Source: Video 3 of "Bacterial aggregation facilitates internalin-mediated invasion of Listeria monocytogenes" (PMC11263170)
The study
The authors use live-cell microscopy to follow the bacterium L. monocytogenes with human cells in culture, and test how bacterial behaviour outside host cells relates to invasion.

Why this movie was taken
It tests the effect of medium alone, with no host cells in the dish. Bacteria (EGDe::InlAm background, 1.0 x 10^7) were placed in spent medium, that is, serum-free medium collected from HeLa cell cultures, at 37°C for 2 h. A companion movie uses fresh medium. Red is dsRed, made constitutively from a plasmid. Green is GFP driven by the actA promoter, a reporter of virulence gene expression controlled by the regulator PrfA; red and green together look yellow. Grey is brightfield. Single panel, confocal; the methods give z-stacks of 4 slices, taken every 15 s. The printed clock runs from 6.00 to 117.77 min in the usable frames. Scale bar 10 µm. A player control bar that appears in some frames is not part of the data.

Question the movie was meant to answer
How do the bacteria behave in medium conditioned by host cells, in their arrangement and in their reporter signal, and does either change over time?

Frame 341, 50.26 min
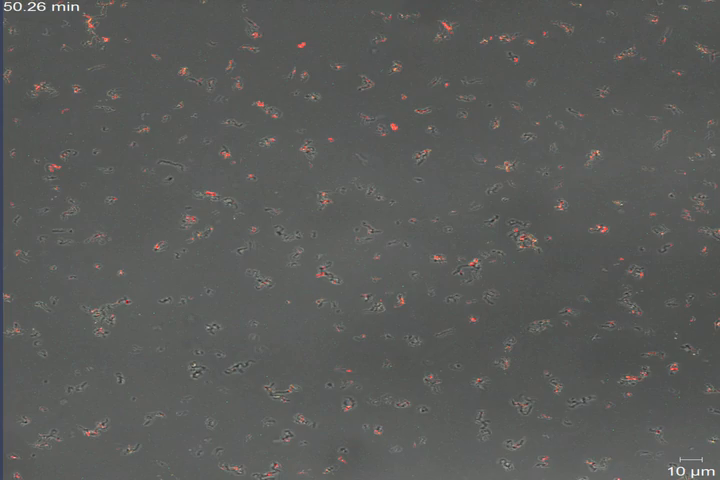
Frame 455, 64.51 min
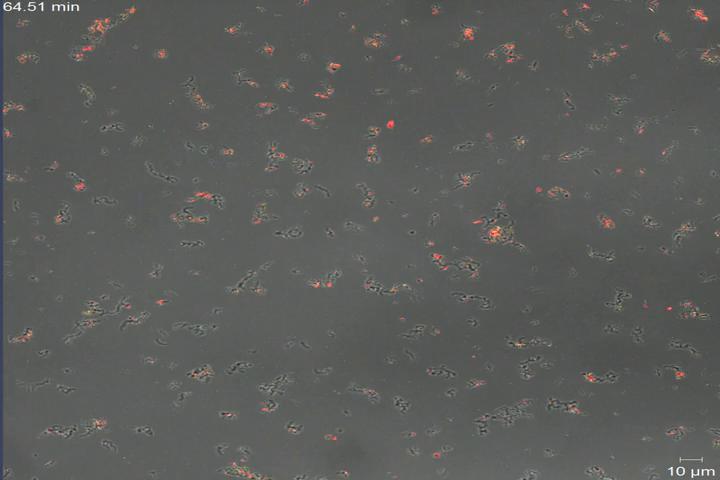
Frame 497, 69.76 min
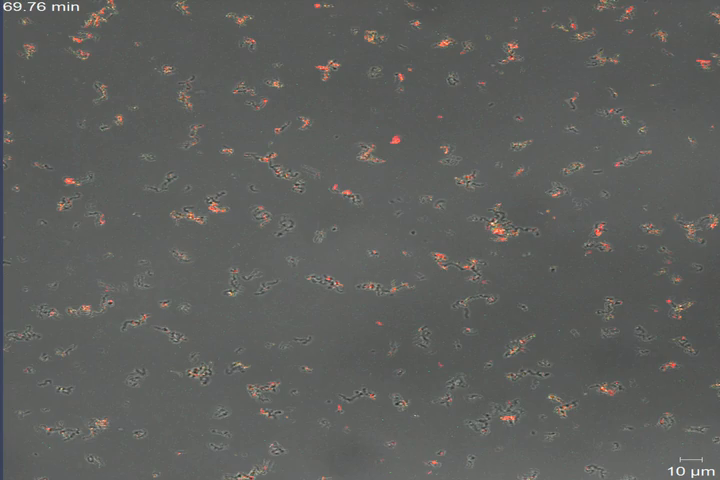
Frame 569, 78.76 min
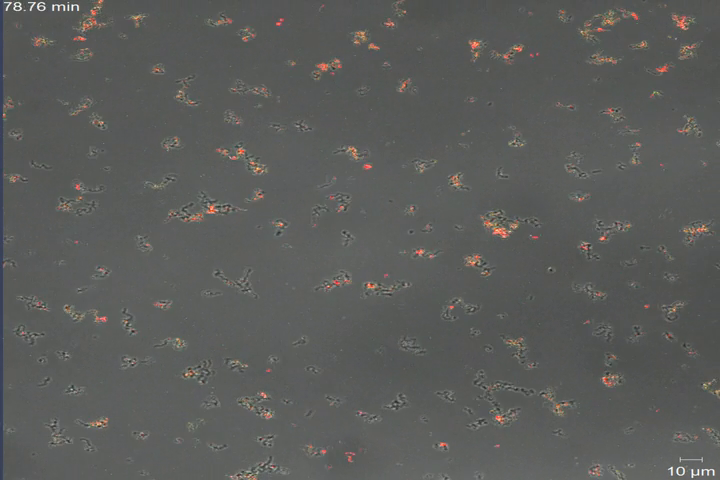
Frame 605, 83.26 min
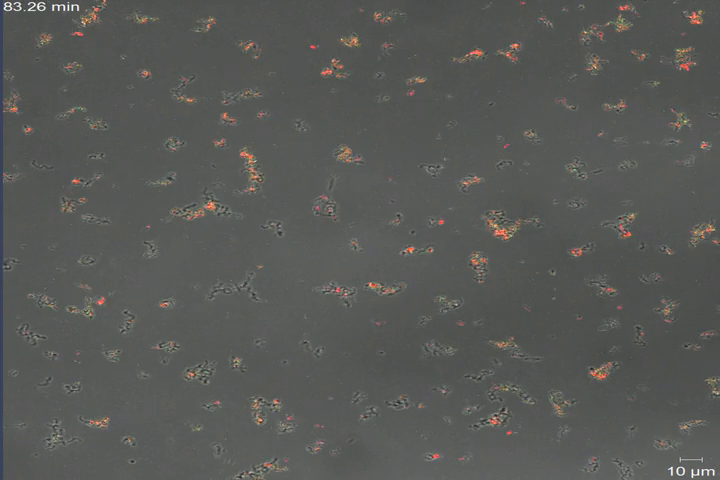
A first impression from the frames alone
A minority of intensely dsRed-bright bodies stays free and GFP-low while the rest cluster and turn on the reporter. Frames: from about 49 min to the end, one to a few compact, saturated dsRed bodies lie in the clearings with no obvious GFP overlap, while dsRed-bright cells in clusters become clearly double-positive. Several touch clusters and leave. Inference: they could be non-growing cells that accumulate dsRed without dilution and do not fire PrfA, damaged cells, or a poorly adhesive, possibly motile subset. If low PrfA output and poor adhesion go together in single cells, this is natural evidence linking the two. They show little brightfield outline, so they may lie above the brightfield plane, and saturation in dsRed could mask weak GFP.

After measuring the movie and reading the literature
Free bright-red Listeria lack the clusters' green signal
In one movie of Listeria in medium from human cells, the few bright-red bodies seen loose late on mostly lack the green virulence-gene signal of the clumps, but other loose bacteria are dark too, and some red, green-free bodies touch or sit in clumps.

What is untested comes first. Whether low virulence-gene output keeps bacteria out of clumps needs raw z-slices, a growth or viability marker and an adhesion test. None exists here, so only an association can be judged.

The association is real but narrow. In the last 25 distinct images, about 18 of 19 free red-bright sightings have a green index near background, against about 9 of 291 equally or less red cores in clusters. A second method gives 23 of 28 against 25 of 596. These are repeat sightings of few bodies in one field. Display saturation does not hide green, since the reddest cluster peaks are green, and no displaced green lies beside the moving bodies.

Several measurements go against a special subset. The contrast is weak at 49-66 min, when the reader starts it, and at 66-81 min only 13 of 25 free peaks are low. Of the reddest late free peaks, 4 of 11 are not low. Loose small objects are mostly green-free whatever their redness, and redder ones are on average greener. Of 146 free red sightings, 16 are green. The bodies are present from the start and become rarer. They do not simply avoid clusters: 10 of 23 late green-free bright sightings are in or touching one; one touches and leaves, and one red spot stays inside a cluster for about 9 min. They move no more clearly than other small objects.

Their vivid look may be partly optical. At one followed position the red vanishes and returns, leaving a faint grey rod, and Video 1 shows rods inside a red halo. Against this, red-bright small objects have dark outlines more often than dim ones, so height is only a moderate favourite.

Known biology offers a cause without proving it. ActA-negative mutants are nearly excluded from wild-type aggregates, with a few trapped; PrfA output varies between cells; non-replicating bacteria in macrophages keep this promoter basal; and dsRed fades with rapid growth. Low ActA, non-growth, and late settling all remain open.

The paper does not discuss the bodies in the passages read, but Figure 5A shows red-only spots and Figure 5B pools single bacteria with aggregates, including a low tail. The picture of Fig S2 was not opened. Similar bodies are seen by eye in Videos 1 and 2; Video 4 cannot be judged.

Verdict: late free bright-red bodies in this field mostly lack reporter signal, but neither their separateness nor its cause is established. If real, it extends the known ActA exclusion result to natural variation.

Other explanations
1. Non-growing or damaged cells keeping undiluted dsRed. For: Methods say dsRed may disappear with rapid proliferation; non-replicating bacteria in macrophages keep PactA-GFP basal. Against: no growth or viability readout; redness and green rise together among small late objects. 0.3, overlaps the best reading.
2. Late settlers that have not met a cluster, or a reporter that follows contact or settled growth. For: small loose objects of any redness are mostly GFP-low; red appears and vanishes at one place. Against: all share the medium, and RNA-seq shows the response does not need aggregation. 0.3.
3. Pile-up: stacked cells raise cluster green. Likely contributes; red is not higher in clusters (119 v 137), so not the whole cause. As sole cause 0.1.
4. Saturation masks GFP. Against: equally red cluster peaks are green. 0.03.
5. Motion between channels displaces green. Against: a check. 0.05.
6. Motile subset. Steps fit drift and match other small objects; swimming not tested. 0.05.
7. Debris. Against: rods in Video 1. 0.03.

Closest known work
Nearest: PMC3561219 (Travier 2013; relevant passages opened). Mixed aggregates contain almost exclusively wild-type bacteria with sparse ΔactA cells trapped. Same: cells without ActA mostly stay out, a few are inside. Differs: mutants, end point. What is left as new: the same pattern seen as natural variation, live, in one wild-type field; the causal link is untested.
PMC5349113 (Guldimann 2017; passages opened): extracellular PrfA reporter cells vary, some not fluorescing. Differs: stress in PBS, no aggregation.
PMC10478088 (Moran 2023; passages opened): same group, dsRed PactA-GFP reporter strain; non-replicating bacteria keep PactA-GFP basal. Differs: in macrophages.
PMC5042079 (search summary only): fluorescence dilution marks non-replicating mycobacteria.
PMC11263170 (source; opened).
No paper found that followed reporter-low wild-type cells beside ActA aggregates; title and abstract search of open papers only.

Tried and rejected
Counting every file frame: only 150 images are distinct. First isolation test by surrounding texture replaced by component-based tests because cluster edges leaked in; on that first test only 38-64% of isolated bright bodies were below G-B 8 in the three late blocks, against 1-4% of the others. Saturation and displaced green tested, not supported. 'Brighter red means lower green' tested and contradicted (+0.39 and +0.14). 'Bright bodies lack a brightfield outline' tested over all small objects and not supported: outlines are more frequent among the bright ones. Video 2 automatic count withdrawn because of the red clock. Video 4 threshold found nothing, so absence there is not evidence. Automatic tracks have an 18 px gate and break; lifetimes were not derived beyond one 22-image link.

